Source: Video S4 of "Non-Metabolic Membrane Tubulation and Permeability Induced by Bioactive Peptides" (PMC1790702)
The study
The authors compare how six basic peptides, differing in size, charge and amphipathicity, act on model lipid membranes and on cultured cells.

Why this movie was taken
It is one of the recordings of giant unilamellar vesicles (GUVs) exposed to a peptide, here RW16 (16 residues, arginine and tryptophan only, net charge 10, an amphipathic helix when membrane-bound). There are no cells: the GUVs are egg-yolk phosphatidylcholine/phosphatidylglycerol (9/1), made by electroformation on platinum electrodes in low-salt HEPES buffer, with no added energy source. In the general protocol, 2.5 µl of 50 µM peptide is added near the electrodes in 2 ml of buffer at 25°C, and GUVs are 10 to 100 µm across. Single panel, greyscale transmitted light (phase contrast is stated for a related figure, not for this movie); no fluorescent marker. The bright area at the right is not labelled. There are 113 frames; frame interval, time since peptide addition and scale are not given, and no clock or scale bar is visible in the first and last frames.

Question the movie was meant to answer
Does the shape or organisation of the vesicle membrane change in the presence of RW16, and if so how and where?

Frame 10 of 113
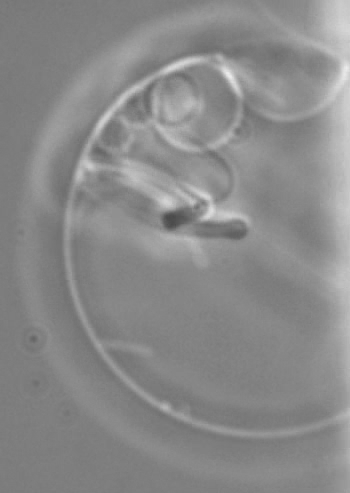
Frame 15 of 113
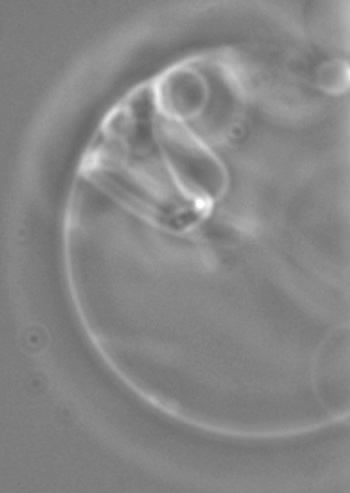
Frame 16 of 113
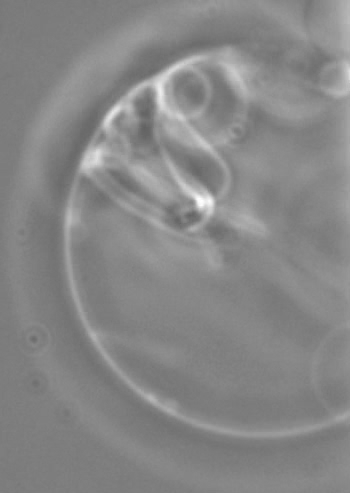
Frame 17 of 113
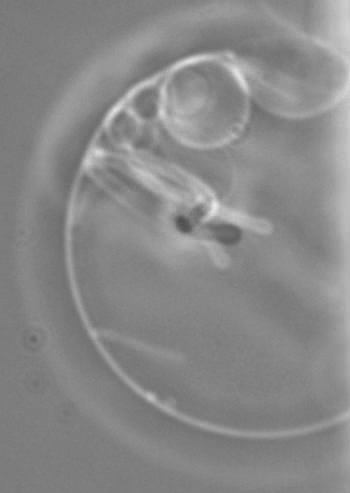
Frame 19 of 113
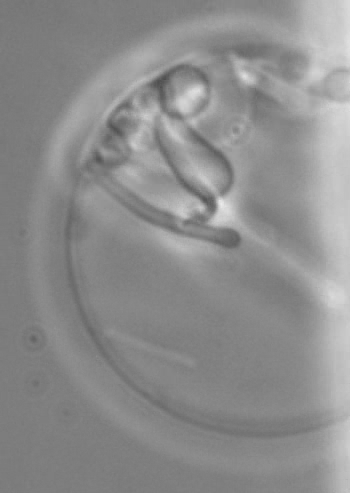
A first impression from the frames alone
Two neighbouring tubules repeat the same programme: fast tip advance, tip stall at a similar depth, then arching near the root. The first tubule's tip advances nearly steadily over frames 10-23, slows over 23-33 and barely moves after about 43, while a bend rises near its root. The later tubule's tip advances quickly over frames 70-84, then creeps over 84-113 while an arch rises behind it. Both tips stall at about the same distance into the lumen, at a path length near one vesicle radius. The notes describe each arch but not the shared stall depth and order of events. Inference: bilayer keeps entering at the base after tip advance is limited by drag on a long tube, by an unseen obstacle or by vesicle depth, so the tube buckles. Two similar events more than 50 frames apart make a chance flow event less likely. Two cases are still few, and the tubes slope through depth.

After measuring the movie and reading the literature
Two membrane tubes grow straight, then arch
In one peptide-treated lipid vesicle, two neighbouring thin inward membrane tubes grew nearly straight to a similar length, after which their tips slowed and most of the further visible lengthening went into an arch near the base, while at least two other tubes in the same vesicle grew past that length.

RW16 makes inward tubes in lipid vesicles that contain no cell machinery, so regularity in their growth would be membrane physics. The first reader claimed that two neighbouring tubes shared a programme: quick tip advance, stall at a similar depth, then arching near the root, as bilayer kept entering at the base. The decisive tests cannot be run: there is no 3D view, mark on a tube, frame interval or second RW16 vesicle.

What is seen is narrower. I traced both tubes, with errors of a few pixels, and compared root-tip distance with path length, because a companion movie's clock shows that its frame interval changed. Both tubes are straight until about 155 px of path, where excess length first stays above 5 px. Thereafter root-tip distance settles near 160-164 px while length goes mostly into an arch: tube 2 gains 59 px of path but 16 px of distance over frames 85-109. The match is looser in broken-line fits, where tube 1's knee moves between 141 and 168 px with the frames used.

Much speaks against a general programme. Of five tubes examined, two show it, two pass the length (to about 257 and 269 px from assumed roots) and one cannot be scored. Depth below the wall differs, about 65-75 px against 91-111 px, and arching overlaps tip slowing. Tube 2's elongation also slows. After frame 56 tube 1's projected length is flat while its arch still rises, one of the reader's own refuting conditions, although its middle is then out of focus. Tube 2 ends beside tube 1, so the pair are not independent.

For the arching itself, continued lengthening against a resisted tip is the simplest reading (about 55%). Wall motion carried tube 1's root and probably helped bend it, but the wall markers had stopped when tube 2 arched. Base entry, drag, obstruction and depth are unseparated. The longer tubes look wider, and stiffness grows with radius in known inward tubes, but blur limits that comparison.

No other movie repeats it (0 of 3): in S2 the base hooks while the tip advances. The paper states growth and mobility and shows bent tubes in Fig 2 and one RW16 still in Fig 3D, without tip kinetics or arching in what I read. I found no direct report, yet bending of a thin tube fed against resistance is expected. This is a modest two-tube case of known mechanics.

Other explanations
1. Root carried by wall motion: contributes to tube 1 about 50%, explains tube 2 under 10%. For: beads and tube 1's root move together. Against: tube 2 arches after the markers stop; translation alone adds no path length.
2. Lumen flow bending the tubes: about 20% as main cause. For: both arches rise to the same side and neighbours drift. Against: flow adds no projected length; the left arm's base bows the other way.
3. Growth or tilt along the optical axis: about 25% for tube 1 late, about 10-15% for tube 2. For: tube 1's middle inverts contrast at f64-70; tube 2's arch fades after f97. A tilted tube dropping into the focal plane would mimic lengthening. Against: tube 2's distal half stays dark.
4. An unseen obstacle or the other tube: about 20%. Tube 2 ends beside tube 1's distal segment, so the two are not independent. Not testable in one plane.
5. Changed frame interval: may explain the slower rates per frame, cannot explain length going into an arch. S2's clock changes from about 5 s to about 0.8 s per frame.
6. Coincidence of the two onset lengths (n=2): about 45%, since two other tubes exceed them and one fitted knee moves from 141 to 168 px with the range used.

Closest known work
Nearest opened: PMC1790702 (source): same tubes; growth and mobility stated. Left as new: only the two-tube description of straight growth, tip slowing and arching at a similar length.
PMC4956757 (opened, passages): semi-flexible inward GUV tubes, persistence length proportional to radius; thermal shapes of existing tubes, not growth-driven arching.
PMC2276244 (opened, passages): penetratin tubes in PC and PC/PG GUVs; no tip slowing or arching in those passages.
PMC6081385 (opened, one passage): inward nanotubes on deflation of charged electroformed GUVs; no tip kinetics there.
PMC5264427 (opened, passages): M1-C protein, relatively stiff inward tubules; no such sequence there.
PMC10148160 (opened, passages): amyloid tubulation; not comparable.
PMC11178357 (abstract only): self-buckling of gliding filaments from propulsion against friction; same mechanical idea, other system.
Coiling of growing myelin figures and multilamellar tubes is recalled, not tested (a check found nothing relevant).

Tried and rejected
Equal depth below the wall: rejected. One stall length for all tubes: rejected, 2 tubes pass it. Strict order 'stall, then arch': rejected. Root migration as cause of both arches: rejected for tube 2. Constant supply throughout: not supported for tube 2, nor for tube 1 after f56. Left arm as a third case: tried, cannot be scored. Sharp common knee: weakened, tube 1's knee depends on the fitted range. First contrast-flattened sheets were blank from display scaling and were redone. Tube 2's f113 line was cut off in a check and recovered in a check. Ten searches found no report of this sequence; they cover titles and abstracts of open papers only.

